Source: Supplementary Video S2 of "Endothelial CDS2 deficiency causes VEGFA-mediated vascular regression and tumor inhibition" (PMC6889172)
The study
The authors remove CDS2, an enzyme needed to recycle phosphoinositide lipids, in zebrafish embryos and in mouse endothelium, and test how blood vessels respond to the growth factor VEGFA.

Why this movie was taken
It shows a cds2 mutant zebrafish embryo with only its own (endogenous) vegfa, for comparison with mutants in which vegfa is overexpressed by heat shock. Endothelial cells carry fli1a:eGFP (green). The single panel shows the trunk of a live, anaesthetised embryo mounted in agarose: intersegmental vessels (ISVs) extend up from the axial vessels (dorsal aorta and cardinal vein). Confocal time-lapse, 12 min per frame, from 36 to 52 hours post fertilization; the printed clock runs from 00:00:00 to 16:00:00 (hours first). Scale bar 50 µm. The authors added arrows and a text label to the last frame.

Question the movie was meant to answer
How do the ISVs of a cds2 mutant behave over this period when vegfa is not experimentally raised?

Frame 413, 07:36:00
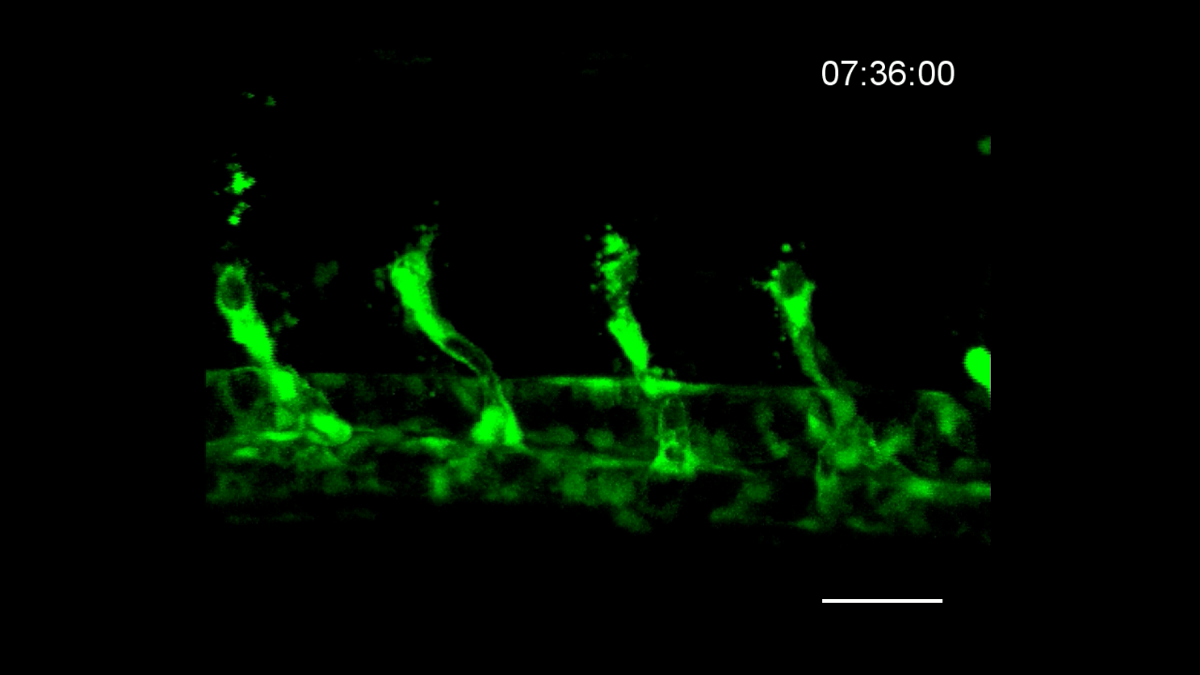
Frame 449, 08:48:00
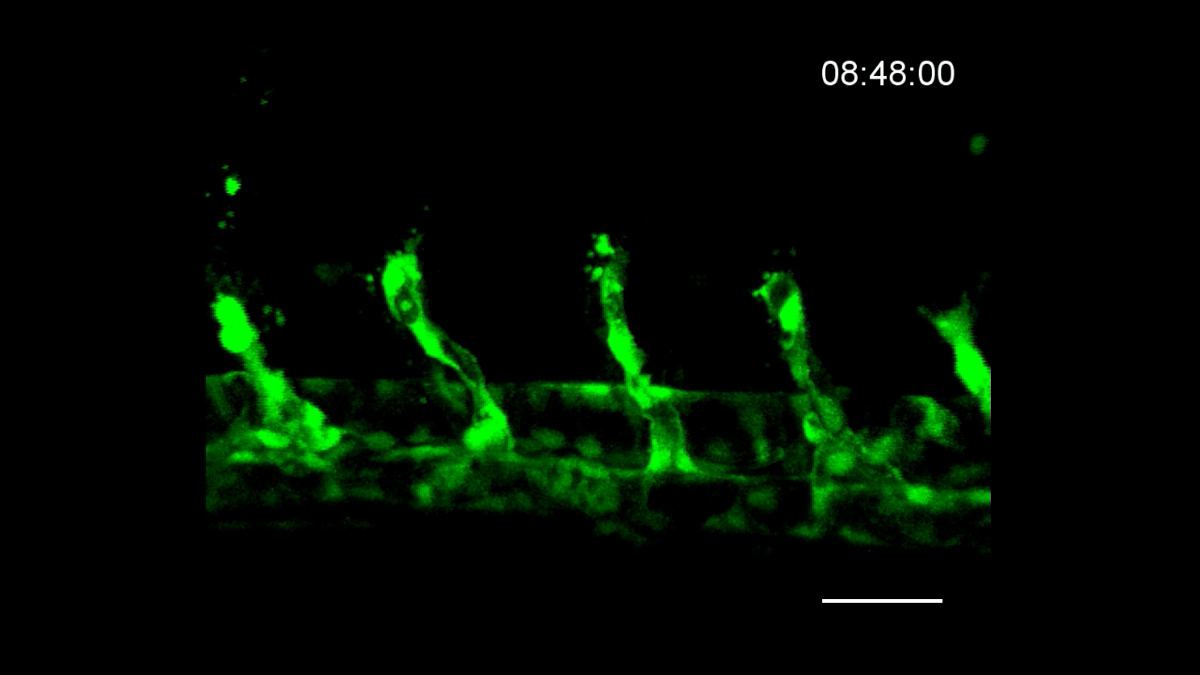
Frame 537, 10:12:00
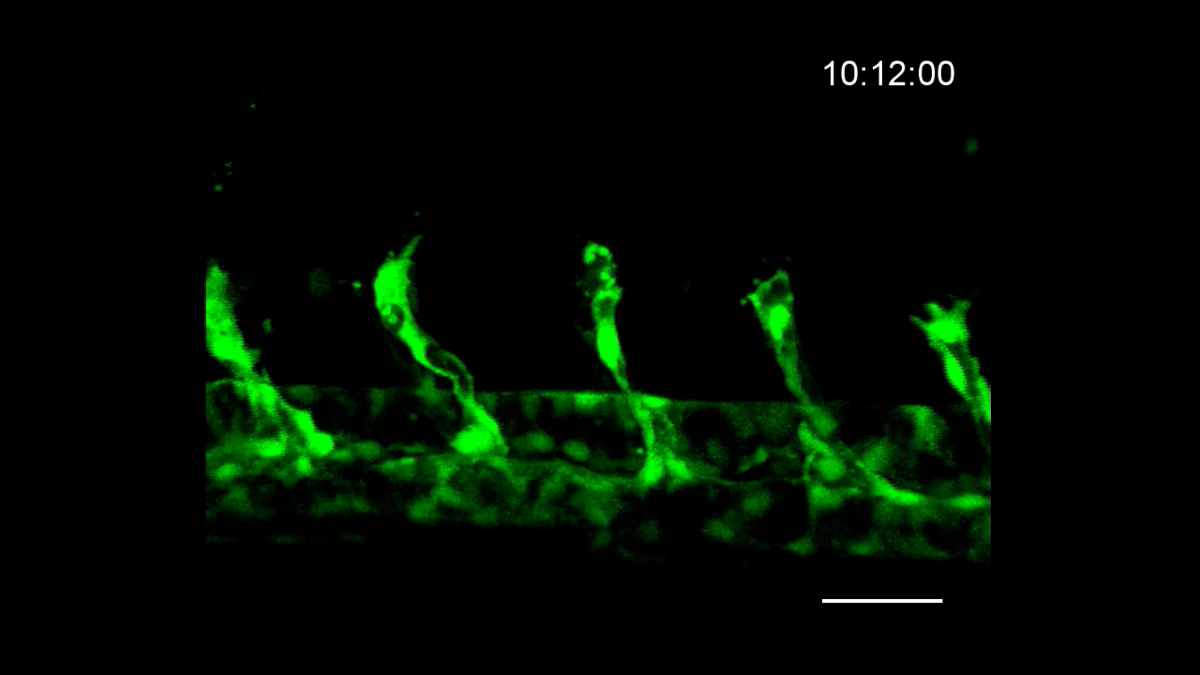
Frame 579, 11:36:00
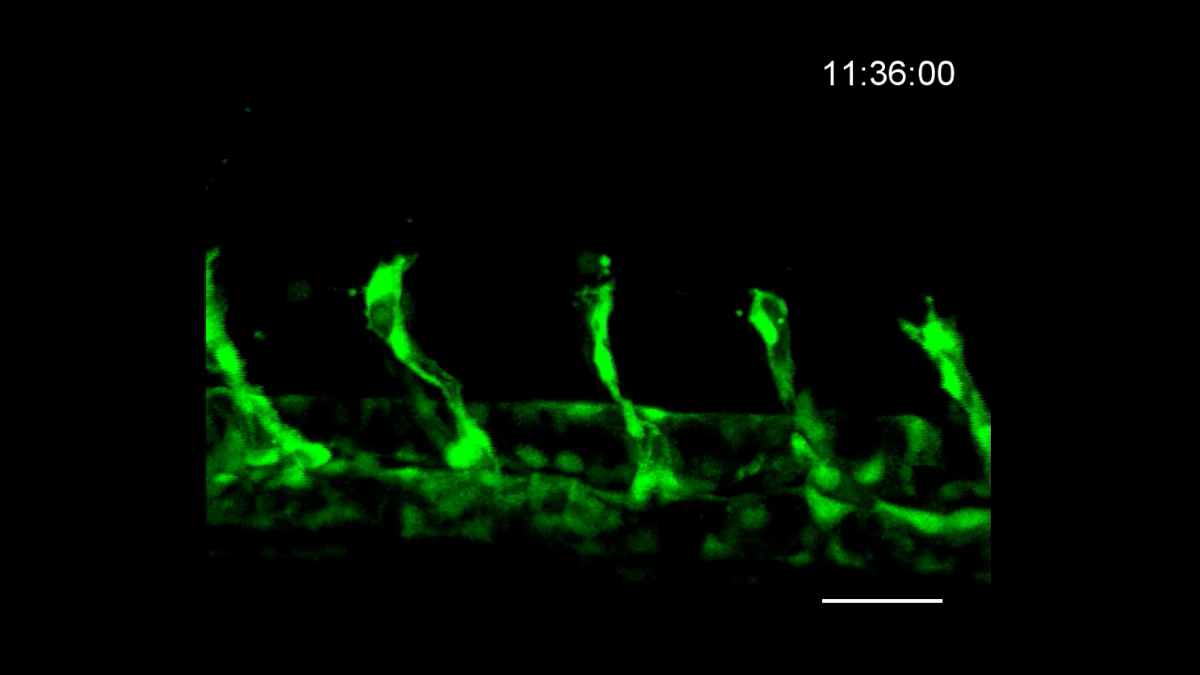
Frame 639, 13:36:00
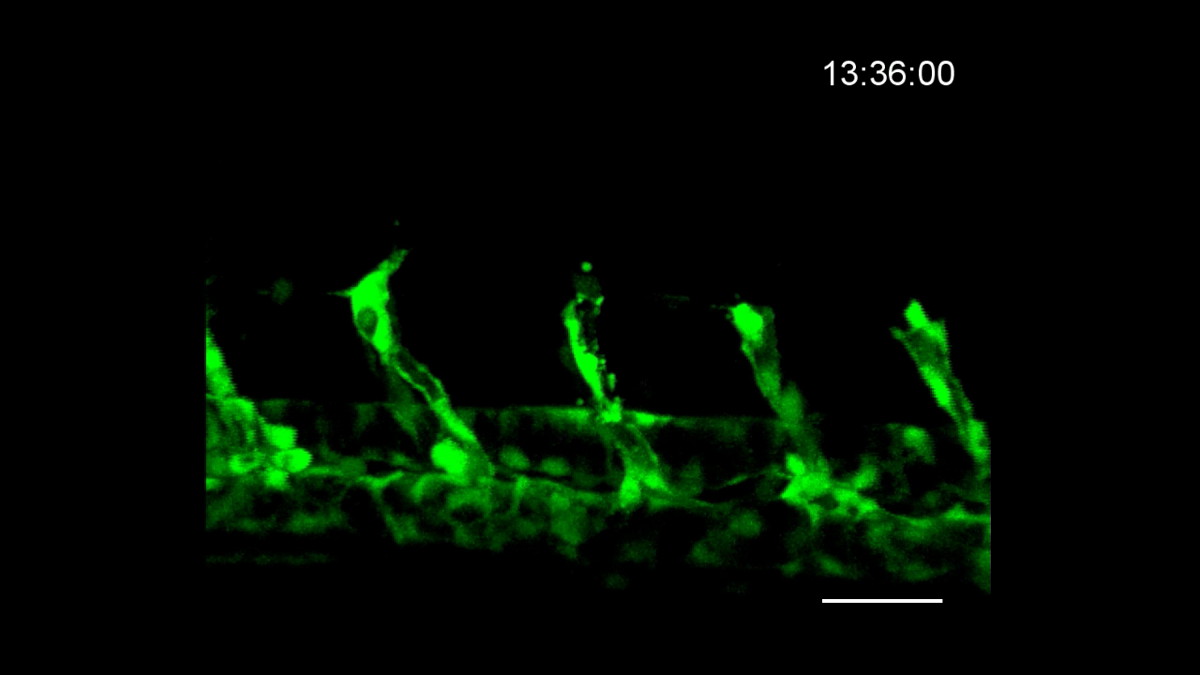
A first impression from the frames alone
A dim, unattached fli1a:eGFP body stays level with the second ISV's tip for hours, changes shape, and ends up facing that ISV's lateral process. Seen in frames: from about 07:36 a faint body with no visible link to any vessel sits level with the second ISV's tip. It persists to 16:00 without breaking up. It is rounded for most of the time, then elongates by about 14:24, when the second ISV's lateral process nearly reaches it. It stays elongated after that process beads and withdraws (15:00-15:36). Debris from the tallest ISV faded over a similar period, so persistence with shape change looks more like a living cell than a fragment. Established: around 2 dpf, vein-derived lymphatic precursors normally reach the horizontal myoseptum, and ISVs probe neighbours with filopodia. Inference: it could be a parachordal lymphatic precursor, a phagocyte carrying GFP, another weakly fli1a-positive cell, or the out-of-focus edge of a deeper structure. The notes do not mention it, and contact is not proven.

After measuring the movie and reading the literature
A faint shape-changing cell beside dying vessel sprouts
In one fish embryo whose vessel sprouts are shedding debris, a faint free cell appears between two sprouts, stays about eight hours, keeps changing shape and twice overlaps one sprout in the image; it most resembles an immune cell, but no marker test of its identity could be made.

What decides identity is missing: no leukocyte or lymphatic marker, no spectrum, no z-stack and no wild-type movie with this reporter. What follows is one body in one embryo.

The body is real. It is not detected at 07:24, is present at 07:36, and is tracked as a separate object at 40 of 43 time points to 16:00; at the other three it joins or nearly joins the second vessel's outline. It is about 11 um across and far dimmer than endothelium. Zero background and constant axial-vessel brightness exclude noise, gain and bleaching. Most of its apparent travel is embryo drift.

Viewing every time point adds to the first account. The body stretches to the second ISV at 08:24-08:48, six hours earlier than noted. It then rounds up, sends out thin processes, overlaps the ISV's lateral process at 14:24, becomes a horseshoe and ends as an oval. Contact in depth is unproven. Its grey level rises by about two thirds late on, for reasons a projection cannot resolve. Other dim bodies occur near the right edge and against the third ISV.

In S1, the only other cytoplasmic-GFP movie, similarly dim branched bodies move above the ISVs. On two hand-linked tracks 11 of 19 links are 24-47 um and 8 of 19 are under 10 um, so they run and pause. That fits leukocytes. But S1 is older and vegfa-overexpressing, and the S2 body moves only 2.1 um per step. It also leaves nearby bright debris uncollected for hours, and no engulfment is proven; the loss of debris at the third ISV is confounded by drift and retraction.

I still favour a leukocyte, possibly a macrophage, at about 60%, over a crest or pigment-lineage cell (about 20%) or lymphatic precursor (about 12%). Presence, shape change and overlap are seen; cell type, source of the green and any effect on the vessel are untested. Of two overlaps, one was followed by withdrawal of the vessel's process and one was not, so a trimming role is unlikely on this evidence.

The source text passages, legends, Fig. 1, Fig. 6 and Fig. S1 do not mention or mark the cell; Figs 2-5, 7 and S2-S8 were not opened. The nearest opened paper, PMC5493593, shows marked macrophages touching unperfused trunk vessels before regression. What is left as new is only an unmarked, similar-looking cell in a cds2 mutant. Crossing in a red mpeg1 reporter would settle it.

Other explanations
Probabilities are judgements, not measurements.
1. Other weakly labelled or autofluorescent mesenchymal cell (crest or pigment precursor at the myoseptum), about 20%. For: long stay at that level, slow movement, and a persistent faint streak at the same level between ISV3 and ISV4. Against: appears within one interval. No spectral or marker data.
2. Parachordal lymphatic precursor, about 12%. For: right level and age, slow movement, long stay. Against: no venous sprout seen leading to it, compact, far dimmer than venous endothelium.
3. Fixed tissue, muscle nucleus or out-of-focus edge, about 4%. S3 shows dim nuclei near mid-trunk; in S4 one isolated dim nucleus stays a flat ellipse at 18 of 18 sampled frames (aspect 2.6-4.7). S2's body changes form far more, but the reporter differs, so this comparison is only indicative.
4. Vessel fragment or debris, about 4%. Debris is generally brighter, smaller and fades; this body lasts and brightens late.
5. Noise, bleaching, gain or repeated frames: excluded by zero background, constant axial level and unique time points.

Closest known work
Nearest: PMC5493593 (opened by keyword): mpeg1+ macrophages in the zebrafish trunk, imaged from 58 hpf, contact an unperfused DLAV vessel just before it regresses. Same trunk, similar age, marker-proven cell; differs in vessel and genotype.
PMC6031709 (opened by keyword): coro1a+ microglia engulf apoptotic endothelial cells in brain vessel pruning at 3-3.5 dpf and are not needed for pruning.
PMC6028026 (opened by keyword): macrophages at fli1:GFP zebrafish wounds stay with vessels and some contain GFP+ vessel material, so a macrophage can be green; later stage, wound setting.
PMC9042226 (opened by keyword): lymphatic precursors leave the vein about 34 hpf, reach the horizontal myoseptum and leave after about 10 h; the rival identity.
PMC12010910, PMC11303510: search abstracts only, not opened.
Left as new: only one unmarked, probably leukocyte-like cell beside cds2-mutant ISVs.

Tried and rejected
Lymphatic precursor as first choice; gain or bleaching (axial level constant); drift as the cause of shape change; fixed myoseptal nucleus. Phagocytosis at ISV3 as proof (fixed window). Automatic object lists in S1 and at the ISV3 tip mix in debris and dim vessel parts, so no cell count is claimed from them. The two S1 tracks were chosen by hand and are not a sample of all S1 bodies. No paper opened here documents dim fli1a:eGFP leukocytes at this stage; weak reporter expression in them remains an inference.

